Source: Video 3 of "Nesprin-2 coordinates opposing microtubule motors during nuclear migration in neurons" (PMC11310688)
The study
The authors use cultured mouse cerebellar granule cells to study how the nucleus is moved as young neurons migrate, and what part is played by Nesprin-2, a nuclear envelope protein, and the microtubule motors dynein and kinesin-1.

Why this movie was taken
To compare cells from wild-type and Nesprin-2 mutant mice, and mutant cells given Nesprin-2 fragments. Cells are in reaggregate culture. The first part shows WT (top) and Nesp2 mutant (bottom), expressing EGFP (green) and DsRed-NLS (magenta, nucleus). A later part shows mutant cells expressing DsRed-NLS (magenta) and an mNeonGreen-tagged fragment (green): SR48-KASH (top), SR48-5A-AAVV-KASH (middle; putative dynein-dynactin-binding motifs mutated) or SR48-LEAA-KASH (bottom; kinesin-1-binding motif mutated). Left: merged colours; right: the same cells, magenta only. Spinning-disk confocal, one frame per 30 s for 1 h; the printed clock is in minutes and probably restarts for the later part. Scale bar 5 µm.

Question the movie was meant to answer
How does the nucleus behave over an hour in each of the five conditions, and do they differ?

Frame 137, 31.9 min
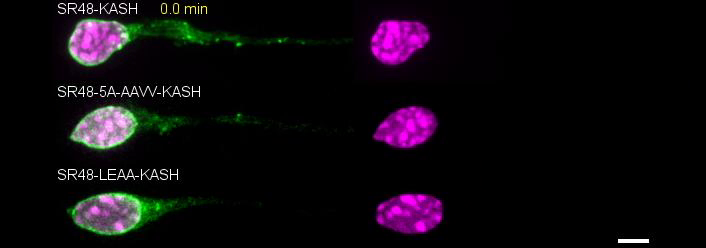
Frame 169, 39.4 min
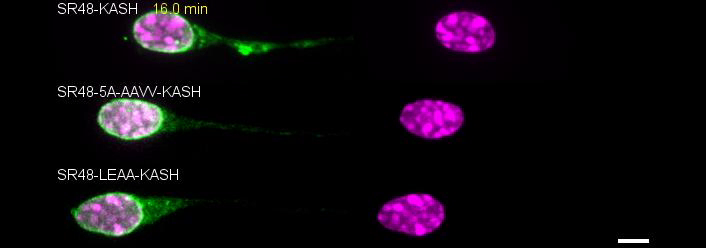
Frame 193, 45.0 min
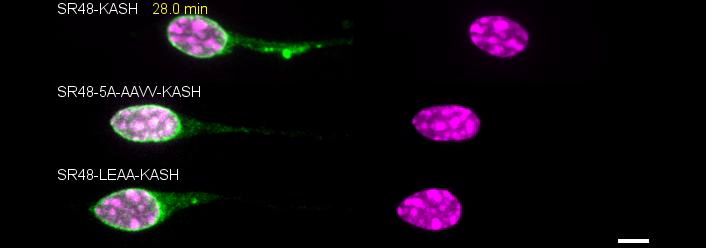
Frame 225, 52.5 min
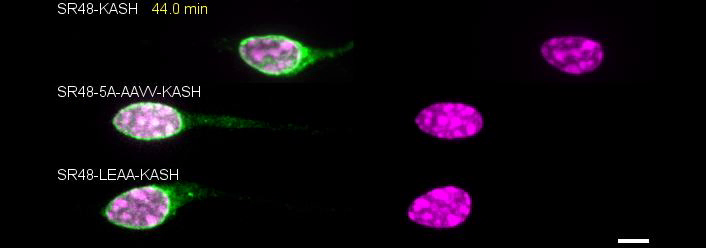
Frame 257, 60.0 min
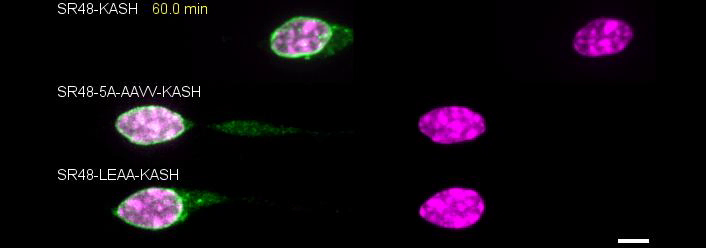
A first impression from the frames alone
The short fragment restores net distance but not the WT back-slips: rescue looks smoother than normal. Seen: WT and SR48-KASH nuclei cover similar net distances (about 35 and 33 µm by the notes). The WT nucleus repeatedly slips back by 3–4.5 µm, whereas SR48-KASH loses almost nothing and mostly stalls or creeps between advances. Established: giant Nesprin-2 has N-terminal actin-binding domains and a long spectrin-repeat rod, most of which a short SR48-KASH fragment should lack. Inference: motor recruitment may suffice for forward transport, while parts missing from the fragment, or its expression level, normally allow backward pull, elastic recoil or actin coupling. Equal distance could hide a different mechanism.

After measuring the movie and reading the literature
Smoother rescued nucleus: two cells, reversed elsewhere
In this movie the rescued cell's nucleus slips backward far less than the normal cell's, but the paper's own plot of another pair of cells shows the reverse, so these single examples do not show that rescue is smoother than normal movement.

The test this claim needs, slip size in many wild-type and rescued cells at known expression, could not be run. The evidence here is seven cells: five controls with full Nesprin-2 and two rescued.

Migrating granule neurons move their nucleus forward with frequent backward steps, as the source states. The first reader saw the wild-type nucleus fall back repeatedly while a nucleus rescued with SR48-KASH hardly did, and suggested that parts missing from the fragment supply a backward pull.

The two tracks are as described. Wild type gains 35.2 µm with slips of 4.7, 4.5 and 2.7 µm; the rescued nucleus gains 33.0 µm with a largest slip of about 1.4 µm. Noise is below 0.25 µm, and front, centre and rear retreat together in all three wild-type slips. The leading-process swelling stays put in the first two; in the third it is merged with the nucleus.

The step from two cells to two conditions fails. Figure 3G plots another wild-type and another rescued cell; end points and pictures do not match the movie. There the rescued nucleus slips about 4.3 µm and wild type about 1 µm (by eye). Slips of 3 µm or more occur in 1 of 2 rescued and 1 of 5 control cells. The other controls reach 0.9 µm (Video 1 lobe), 2.3 µm (Video 1 reaggregate) and 0.7 µm (Video 10, about half an hour). Window length and sampling do not explain this, since the wild-type cell shows at least 2.6 µm in every 32-min window at 1-min sampling.

One measurement goes against me. The control in the same kind of culture, Video 1 reaggregate, goes backward more than the movie's rescued cell: 11.0 versus 6.0 µm in total, 39% versus 27% of steps, and three slips of at least 1.5 µm versus none. A modest shift therefore remains possible.

No mechanism was tested. SR48-KASH lacks the actin-binding end and most of the rod, yet one cell carrying it slips about 4.3 µm, so those parts are not needed for a large slip in that cell. The source, citing Gonçalves et al. 2020, says the actin-binding end is not needed for rescuing migration; I could not open that paper.

The source compares net displacement in 36 and 45 cells (p=0.8991) but shows no slip sizes by genotype in the text and figures I read. I conclude that cell-to-cell variation is the likeliest account (about 85%). Slip sizes from the authors' existing tracks would settle it.

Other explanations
1. Missing actin-binding end or long rod removes a backward pull (about 6%). For: SR48-KASH lacks the CH domains and SR1-47 (Fig. 2A,D); the reaggregate control slips more than the movie's rescued cell. Against: 1 of 2 rescued cells slips about 4.3 µm without these parts. The source says the CH domain is not required for rescuing migration, citing Gonçalves 2020, but that is about migration, not slips. Not tested by any construct here.
2. Expression level of the fragment sets slipping (about 4%): untested; no matched reference for brightness.
3. Separate experiments or marker (EGFP versus mNG fragment, about 4%): untested.
4. Drift, focus or segmentation (about 1%): against, edges and centroid retreat together, and the dilation stays in the first two slips.
A sub-reading of the main explanation, not a separate rival: the movie's WT nucleus separates from its dilation and later jumps 14.8 µm in 5 min, a saltatory state in which slips may be larger. Inference, one cell.

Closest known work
Nearest paper opened: PMC11310688 (source, read in passages). Same: cells, constructs, nuclear backward steps, equal net displacement, single trajectories. Different: no slip sizes by genotype. Left as new: only the measured slips of this movie's two cells; the proposed difference between conditions is contradicted by its Fig. 3G pair.
PMC10022797 (opened in passages): BICD2 mutants and neuronal migration by position in tissue; no nuclear slips in the passages read.
PMC9670326 (Gonçalves et al. 2020): not in the open collection; known only as cited by the source.
PMC13015778 and PMC13001094: abstract openings only; co-migration model and Nesprin-2/BicD2 structure; no slip statistics in what I saw.

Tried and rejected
Threshold dependence (three agree); shape change (edges and centroid retreat together); drift (dilation stays in two of three slips); repeated frames (title card only). Sampling: at 1-min sampling and in 32-min windows WT slips remain 2.6-4.5 µm and SR48 0.8-0.9 µm, so V10's shorter, sparser movie would still have shown slips like the WT cell's. Positive control for the tracker: it finds 4.0 and 3.1 µm slips in a KLC1-TPR cell and 2.6 µm in Lis1N and Kif5B-tail lobe cells. Not run: expression level (no reference), population slips (no tracks), digitising Fig. 3G by software (figure not in the sandbox; read by eye, about ±0.3 µm).

